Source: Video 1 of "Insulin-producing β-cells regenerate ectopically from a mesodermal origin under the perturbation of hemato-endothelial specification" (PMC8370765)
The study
The authors destroy the insulin-producing β-cells of zebrafish larvae and study their regeneration in npas4l (cloche) mutants, which lack most endothelial and blood cells. Ablation uses nitroreductase made under the insulin promoter, which turns the added drug metronidazole into a toxin; the drug was given from 1 to 2 days post-fertilisation (dpf).

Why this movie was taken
It is a live test of calcium activity in insulin-promoter-active cells of one npas4l mutant at 3 dpf, after about one day of regeneration. Green is the calcium sensor GCaMP6s under the insulin promoter (brighter when calcium rises). The larva also carries ins:mCherry, but only green is shown. One field, no separate panels; printed labels mark a 'pancreatic' site and an 'ectopic' site (outside the pancreas). Confocal with fully open pinhole, 20x water lens. The printed clock runs from 0 to 21 min; glucose (200 mM) was added to the medium at about 9 min. No scale bar; the real interval between movie frames is uncertain.

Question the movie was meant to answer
What does the calcium signal do at each labelled site before and after glucose is added?

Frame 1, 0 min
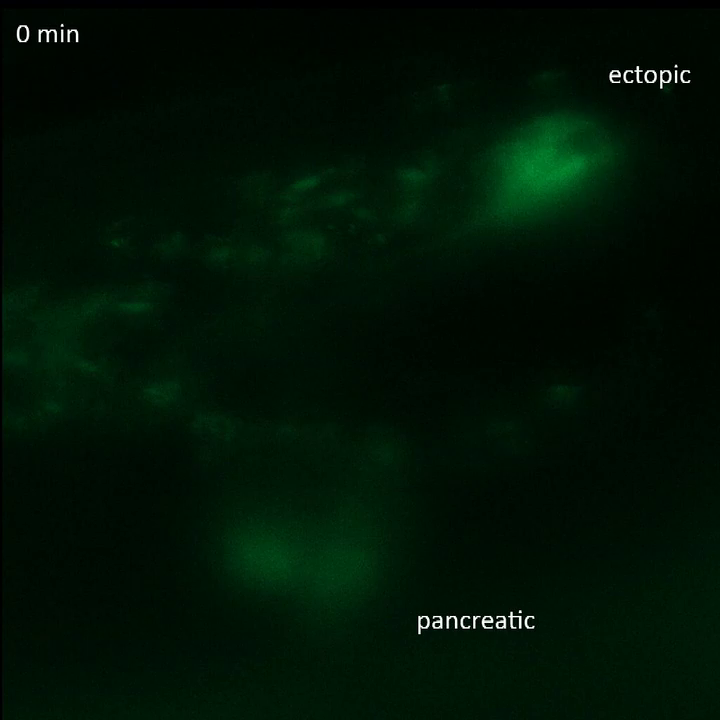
Two groups of insulin-promoter-active cells are at rest here, before any glucose challenge, in a mutant larva about a day into β-cell regeneration. One lies at the pancreatic site, where the islet belongs; the other is ectopic, outside the pancreas. In a mature β-cell, glucose metabolism raises ATP, which closes K-ATP channels; the membrane depolarises, voltage-gated calcium channels open, and the calcium that enters triggers insulin release. GCaMP6s reports that calcium step, so adding glucose asks whether the ectopic cells merely switch on the insulin promoter or also couple sugar to calcium as β-cells do. Because npas4l mutants lack most vessels and blood, glucose probably has to reach both sites largely by diffusion through tissue, which could delay a response.

At this baseline, the ectopic group already gives the stronger GCaMP6s signal, while the pancreatic cells form two dim, adjoining patches. That difference could mean higher resting calcium, but also more sensor, more cells or a shallower position, so each site is best compared with itself over time. The open pinhole blends cells within each group, hiding individual activity. The faint flecks between the sites are probably autofluorescent skin or pigment cells rather than insulin-expressing cells. One frame cannot show whether either group is spontaneously active.

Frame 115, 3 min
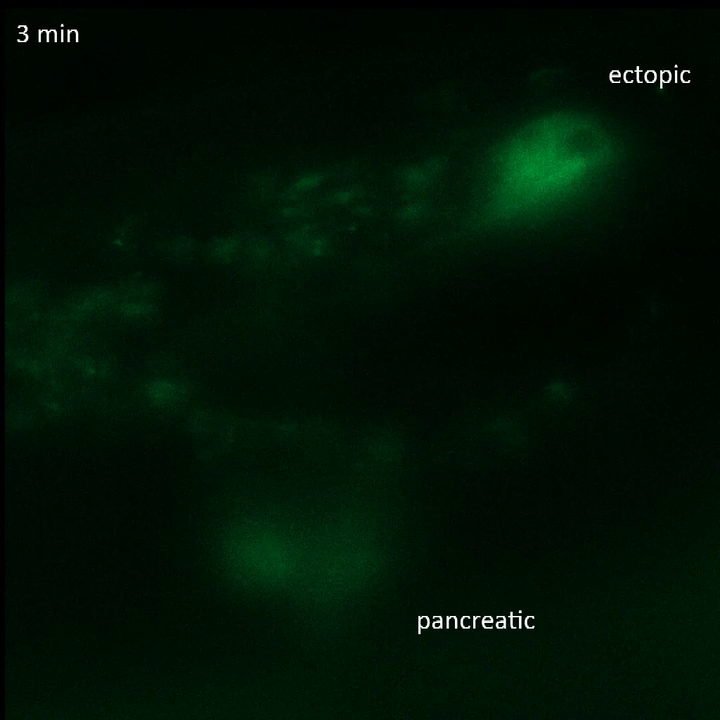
Both groups of insulin-promoter-active cells stay near their resting calcium over these three minutes, still without added glucose. The ectopic cells keep their stronger GCaMP6s signal, and the pancreatic cells stay dim, with no sustained rise or coordinated pulse at either site. This is what would be expected if K-ATP channels are holding the membranes below the threshold for calcium entry, though a steady signal cannot show that directly. Brief spikes in single cells could also be missed, because blurred light from neighbouring cells averages them out.

A dark, rounded gap within the ectopic group is now better defined. It is probably a nucleus that largely excludes the sensor, or a cell lacking it. Because the autofluorescent flecks also change shape slightly, a small focus or tissue shift explains this better than a local calcium change. The steady baseline makes a later sustained rise easier to link to glucose.

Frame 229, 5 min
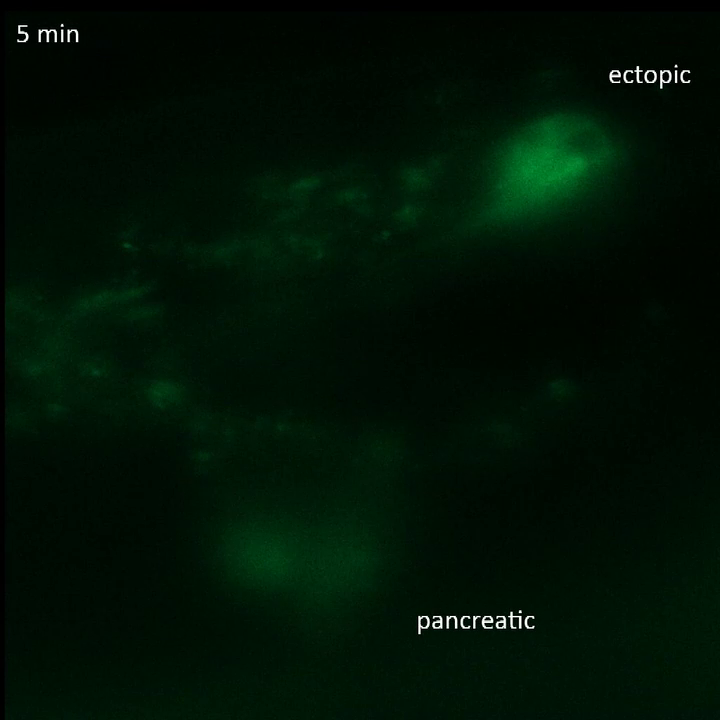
One part of the ectopic group fires briefly while the pancreatic cells stay at rest, and all of this is well before glucose. Just before 4 min the cells on the group's tapered side, toward the autofluorescent flecks, raise GCaMP6s by about a sixth within a single 8 s image. A thin process running from them lights up in the same image, most strongly at a spot well along its course, and both fade back over about 30 s. A sudden rise with a slower decay is what a short burst of calcium entry followed by clearance looks like. Tissue around the dark gap hardly changes and the nearest flecks hold steady, so a focus shift is an unlikely cause.

At least one ectopic cell can therefore probably fire without added glucose, and it bears a process longer than its own body. The rise is small beside the group's steady signal, perhaps because stray light from quiet neighbours dilutes it. The pancreatic cells show no pulse; their slight dimming is too small to read as a calcium change. The ectopic signal shows no lasting decline, so bleaching is modest, but its stronger resting glow still cannot be split into sensor amount, depth and resting calcium.

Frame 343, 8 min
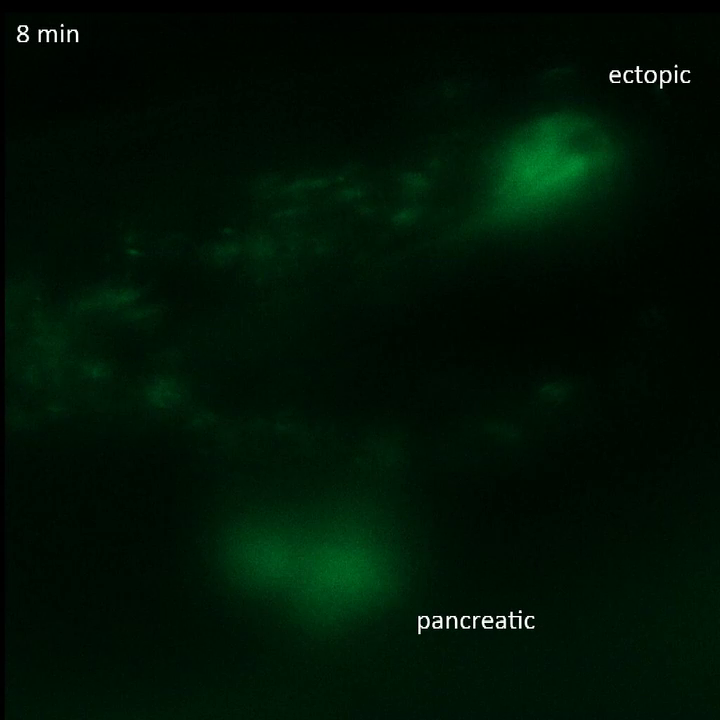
The pancreatic cells now raise their calcium, while the ectopic cells stay near baseline. The patch that was brighter at rest lights up first, more than doubling its GCaMP6s signal within about 20 s at about 6.5 min, while its neighbour is still dim. The neighbour starts to brighten about half a minute later as the first patch fades, and by 8 min it is the stronger of the two, with both above rest. A focus shift is unlikely to produce this order, with the ectopic signal and autofluorescent flecks barely changing.

The rise probably reflects depolarisation and calcium entry. The half-minute lag is too long for an ordinary gap-junction wave, which crosses mouse islet tissue at roughly 70–90 µm per second (PMC3855743). Two groups firing independently, or a slow diffusible signal, fits better.

The burst comes before glucose appears on the recording, so it looks spontaneous. In intact larvae of 3–5 dpf, little or no spontaneous β-cell firing was seen without stimulation (PMC6300091), so this activity may reflect the mutant, the regeneration or the mounting. Like the earlier ectopic transient, it means that firing after glucose cannot be credited to glucose on timing alone.

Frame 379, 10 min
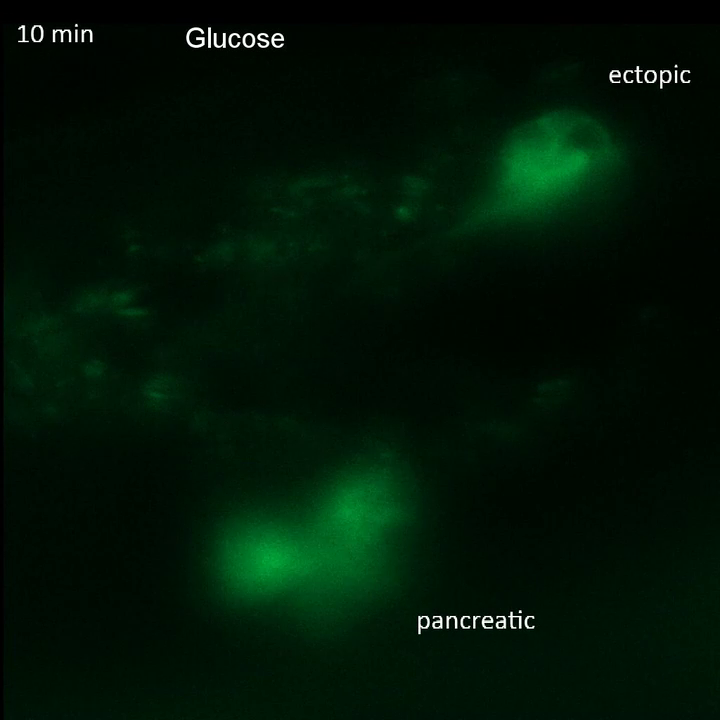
The pancreatic cells fire again, more strongly and in more cells, soon after glucose. The clock jumps by a little over a minute just as the glucose label appears, so recording was probably paused for the addition; this activity starts within about a minute and a half of it. The earlier calcium rise has subsided to a dim plateau around 9 min. Cells on the side facing the ectopic site, almost dark until now, then light up over about 15 s, so this site holds at least three active groups rather than two patches. The far patch follows, becoming the brightest by 10 min, while the patch between them rises less. That staggered order fits separate groups crossing threshold at different times better than one wave passing evenly through coupled cells.

Glucose closing K-ATP channels is a plausible cause. Glucose injected outside the bloodstream of larvae evokes asynchronous β-cell responses after seconds to minutes (PMC6300091), so both the speed and the stagger are possible here. Spontaneous firing had already begun, however, and 200 mM glucose is also an osmotic stimulus.

The ectopic cells look about a tenth brighter after the pause, but their dark gap is sharper and the flecks brighten too, so a focus shift is the likelier cause. They show no clear glucose response yet.

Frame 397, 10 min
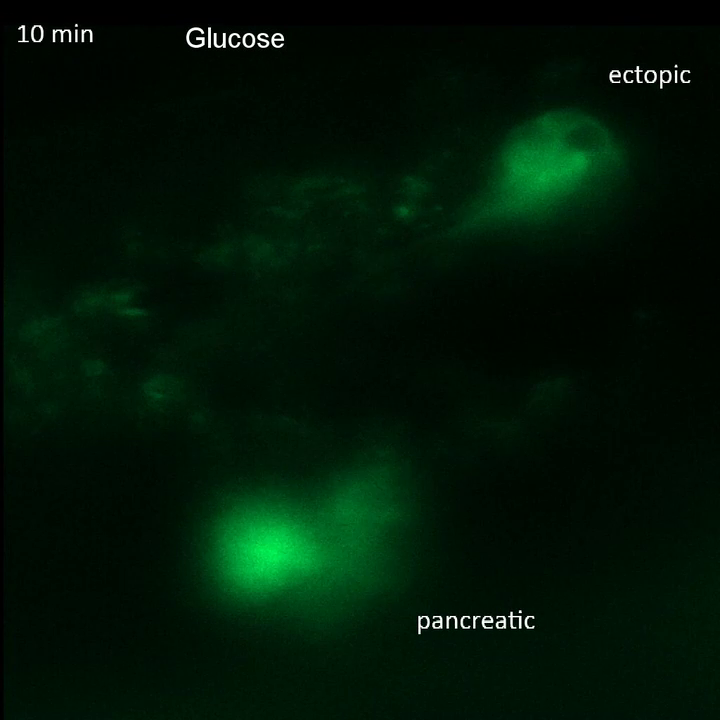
The pancreatic cells now split their activity: the far group drives its calcium to the highest level seen so far, while the group facing the ectopic site lets its calcium fall back. All this happens in about 24 s. The far group climbs steadily, by about half again, without a pause, which suggests sustained calcium entry outrunning the pumps, although separate spikes closer together than the 8 s between images would merge. The facing group dims by about a fifth, as expected when its channels close and calcium is cleared into the ER and out of the cell.

Opposite changes in neighbouring groups argue against a focus shift and against tight electrical coupling, which would tend to make them rise and fall together. Poor coupling need not be a defect of regeneration: in isolated adult zebrafish islets too, neighbouring β-cells fire largely independently (PMC6546968). Glucose may be strengthening an already active group, but spontaneous firing remains possible.

The ectopic cells stay near baseline, still without a clear response.

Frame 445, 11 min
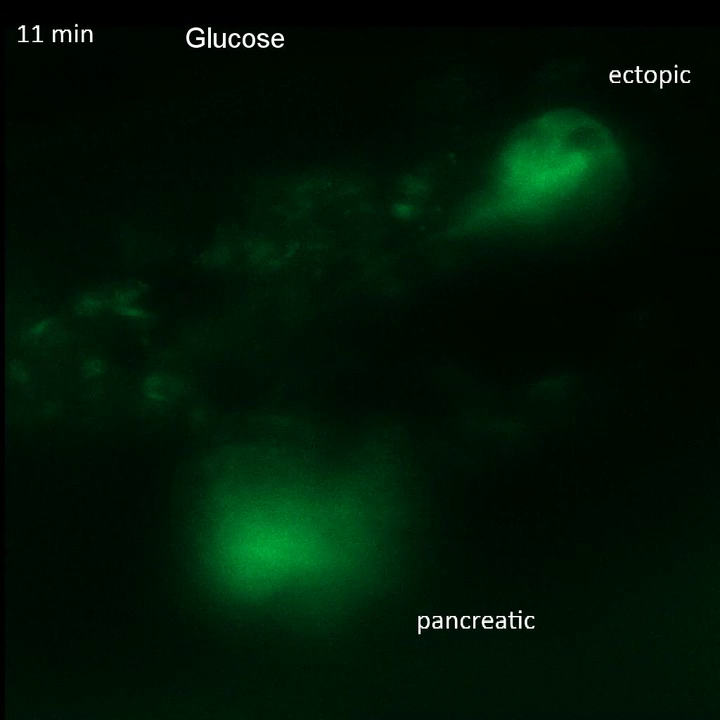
The pancreatic cells come down from their calcium peak without returning to rest, and activity moves among them. The far group loses calcium quickly at first, probably as its channels close and pumps clear the load. It then levels off with a slight rebound while the group facing the ectopic site briefly brightens again. Just before 11 min, GCaMP6s signal also appears along the far group's previously dark flank, toward the autofluorescent flecks, and persists as the facing group fades. This probably marks another set of cells joining in, deeper or out of focus given its diffuse glow, so the site may hold more than three active groups.

Such staggered, overlapping activity fits loosely coupled cells kept near threshold, plausibly by glucose, although spontaneous firing could continue in the same way.

The ectopic cells show no clear calcium rise about two minutes after glucose. Their dark gap blurs while other details sharpen, as a small focus shift would cause; that shift may also contribute to the pancreatic blur.

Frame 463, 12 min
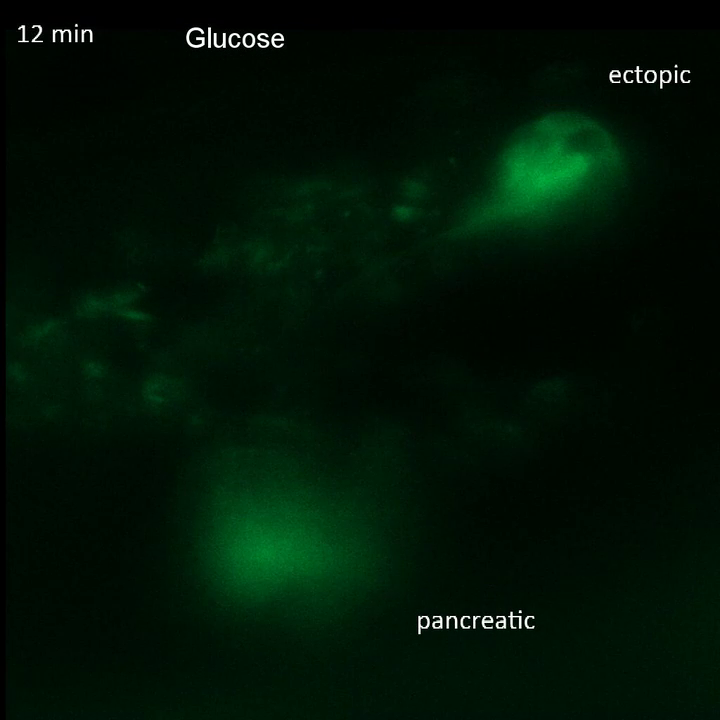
The pancreatic cells now wind down together: calcium falls steadily across the whole site over about half a minute, and no new group fires to replace the fading ones. The far group loses about a quarter of its GCaMP6s signal and is still brightest, while the group facing the ectopic site loses more and is nearly lost in the glow. Signal remains above the early baseline, so the cells have not fully returned to rest.

GCaMP6s itself decays within seconds, so a fall this slow probably reflects calcium entry tapering off, or cells stopping at different times, while pumps clear the load. Bleaching or a general loss of focus is unlikely, because the ectopic signal holds. With glucose presumably still present, this could be a trough between oscillations or the end of a spontaneous burst.

The ectopic cells stay level about three minutes after glucose; their dark gap sharpens again, consistent with focus drift. A delayed response remains possible.

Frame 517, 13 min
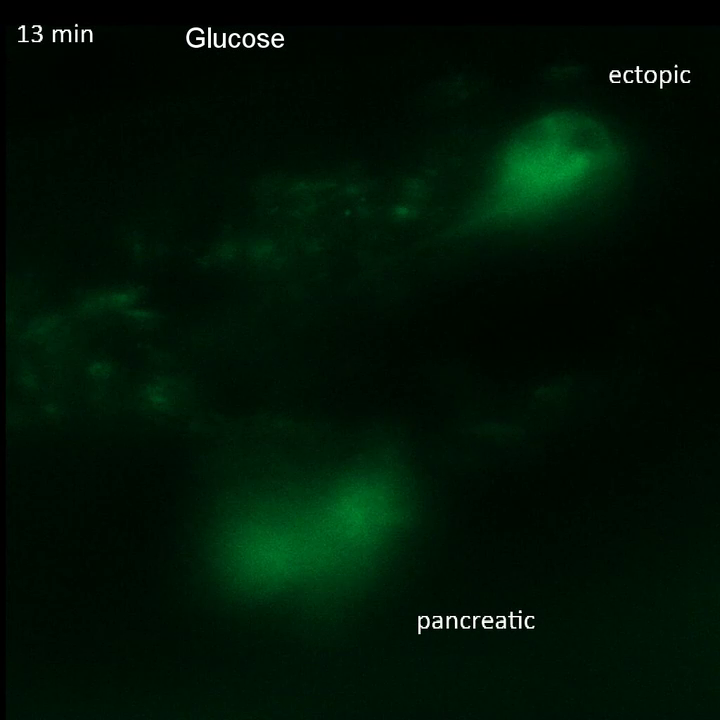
The pancreatic cells start another round of calcium entry, so the decline to 12 min was a trough between bouts, not the end of activity. The far group loses calcium over the first half of this interval, apart from one brief jump as the whole field shifts. Then the group facing the ectopic site, nearly dark at 12 min, rises over about 30 s and by 13 min matches or slightly exceeds its neighbours. The far group stops falling meanwhile and regains about a tenth, little enough for stray light to explain. The diffuse glow on the far group's flank keeps fading, and the flecks hold through the rise, so refocusing is unlikely to explain it.

This facing group stayed almost dark until glucose was added and has now risen repeatedly since, which fits glucose closing K-ATP channels and holding cells near threshold. Spontaneous firing that began elsewhere in the site before glucose remains an alternative. Its strong rise beside a nearly flat far group again suggests weak coupling.

The ectopic signal drops by about a tenth in one step with the field shift, which supports reading its earlier gain as focus. The ectopic cells show no calcium rise about four minutes after glucose. Having fired once before, they probably do not lack excitability; glucose may reach them late or drive them poorly.

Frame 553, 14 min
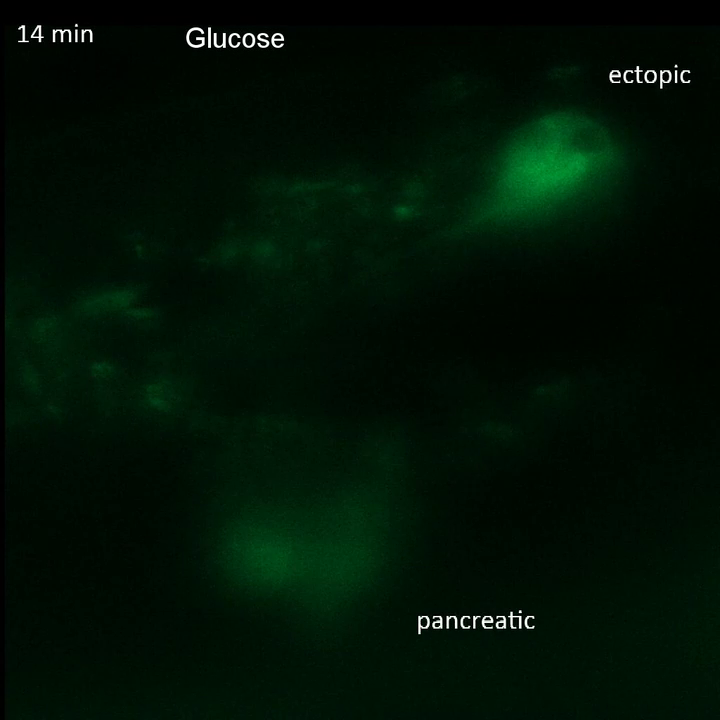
The pancreatic cells end this bout and settle toward a lower calcium level. The group facing the ectopic site holds its GCaMP6s signal only briefly, loses most of it within roughly the first half of the minute, and then fades into the surrounding glow. Its latest bout therefore lasted only about a minute. The far group and the cells beside it decline more gradually and keep a dim signal, with the far group again the brightest.

With glucose presumably still present, the facing group probably repolarised, perhaps as calcium-activated potassium channels opened or ATP dipped and K-ATP channels reopened, while pumps cleared the load. Such feedback produces calcium oscillations in mature islets, but the bouts here are too irregular to establish a rhythm, and spontaneous firing could also simply pause.

The ectopic cells hold their signal about five minutes after glucose, which argues against bleaching or a general loss of focus as the cause of the pancreatic fall. They still show no clear glucose response.

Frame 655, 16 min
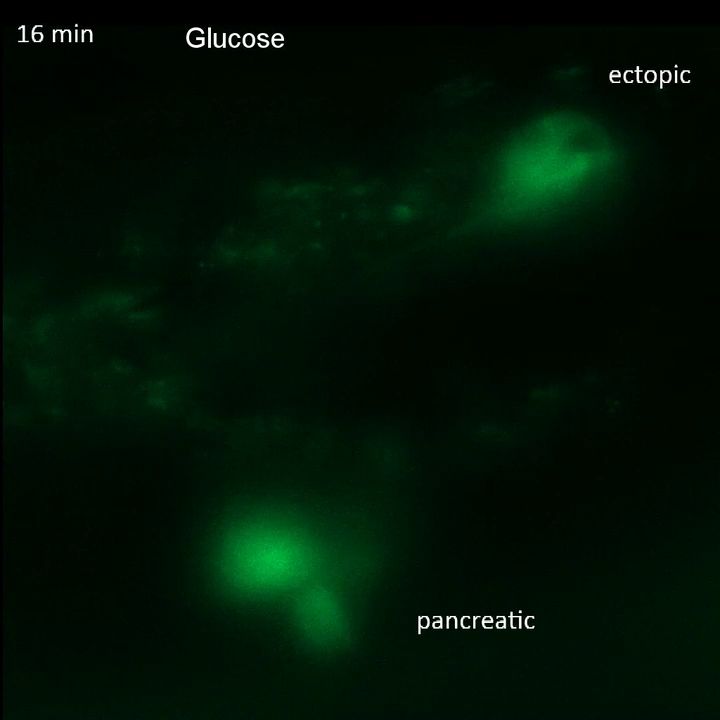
The pancreatic cells start new rounds of calcium entry in a sequence of separate groups, and an ectopic cell fires briefly among them. The far group's flank lights up first as a diffuse, rounded glow, supporting the earlier idea of a distinct set of deeper cells. About 15 s later, while that glow is still at its height, a compact cell or small cluster on the far group's opposite side fires sharply. Both then fade, and calcium falls across the site for most of the 15th minute, until the far group surges by 16 min and the compact cells rise with it, while the group facing the ectopic site stays dim.

The compact cells first fired without the far group, so their shared rise could reflect weak, intermittent coupling or coincidence. Repeated bouts fit glucose holding cells near threshold, but their irregularity still allows spontaneous firing.

At about 14 min an elongated ectopic cell beside the dark gap brightens by about a third within one 8 s image and fades over the next half minute. Its sharp onset, smooth decay and confinement to one cell, with the flecks unchanged, identify a calcium transient rather than a focus shift. It comes about five minutes after glucose and in a different part of the group from the pre-glucose transient, so more than one ectopic cell is excitable. It follows the compact pancreatic cells by seconds, which could be coincidence, and no sustained ectopic rise follows.

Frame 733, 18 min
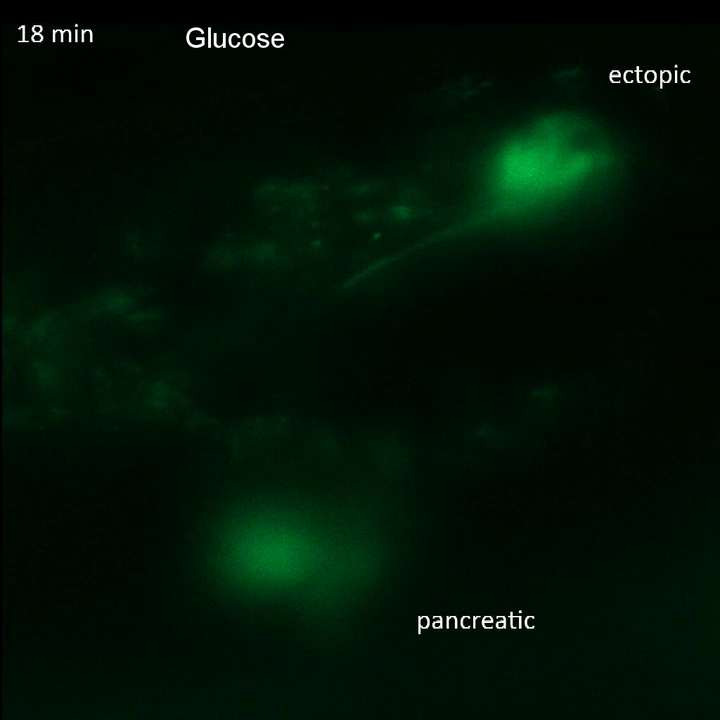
The far group and the compact cells finish their shared bout together: the far group's calcium climbs briefly to a peak at about 16 min, drops quickly, then levels off dimly by about 17 min. The compact cells peak one image earlier, fall over the same period and are almost lost by 18 min. This shared rise and fall modestly strengthens the case for intermittent coupling, though a common input is also possible. Channel closure and calcium clearance probably explain the fall.

The ectopic cells change only at the end. In the last image a rounded cell at the centre of the group brightens by about half, and a long, thin process appears from it, extending toward the autofluorescent flecks. It appears far too quickly to have grown, so it was there before, too dim to see. The rest of the group and the flecks hardly change, so calcium rising together in this cell and its process explains this better than movement. A single speck near the process sharpened one image earlier, so a little refocusing may help. This lies in a different place from the brief firing at 14 min, so another ectopic cell is joining in, eight to nine minutes after glucose. Whether it is a late glucose response is open, because a process-bearing ectopic cell also fired before glucose.

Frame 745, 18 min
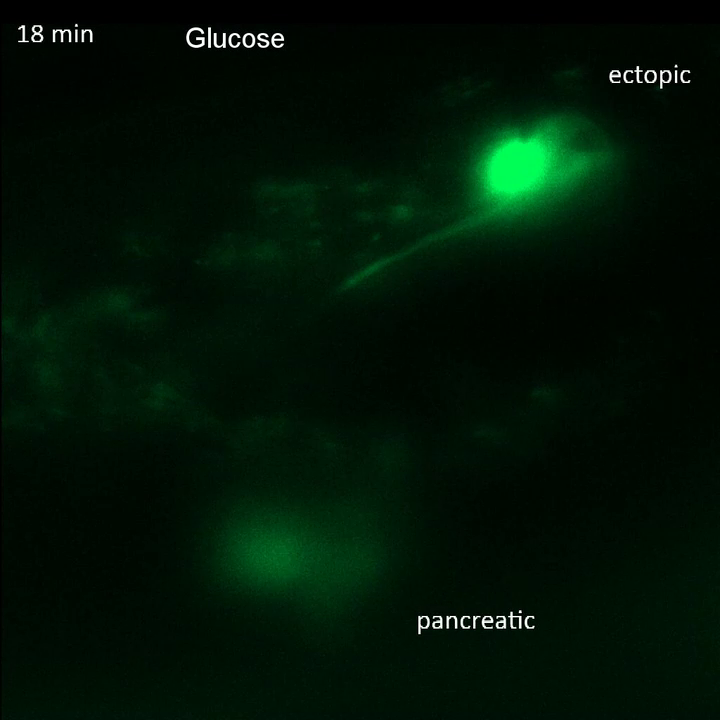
One ectopic cell now fires: the calcium in the central cell jumps again within one 8 s image until the GCaMP6s signal saturates, then stays high through the end of this 16 s interval. Its long process brightens at the same time, while the tissue on the side where the process leaves the group gains no more than the glare seen all round the cell. The process therefore probably belongs to this cell, and depolarisation may open calcium channels along its length. The process then dims slightly while the cell body stays saturated, perhaps because a thin process clears calcium faster. Ectopic neighbours around the dark gap change little apart from stray glow, which suggests weak coupling.

The autofluorescent flecks hardly brighten and the pancreatic cells fade slightly, so focus cannot explain a jump this large.

Coming about nine minutes after glucose, this is far the strongest ectopic response so far, after a brief one at 14 min. It fits delayed glucose sensing through slow delivery. The small transient before glucose shows that these cells can also fire unprompted, so a spontaneous event is not excluded.

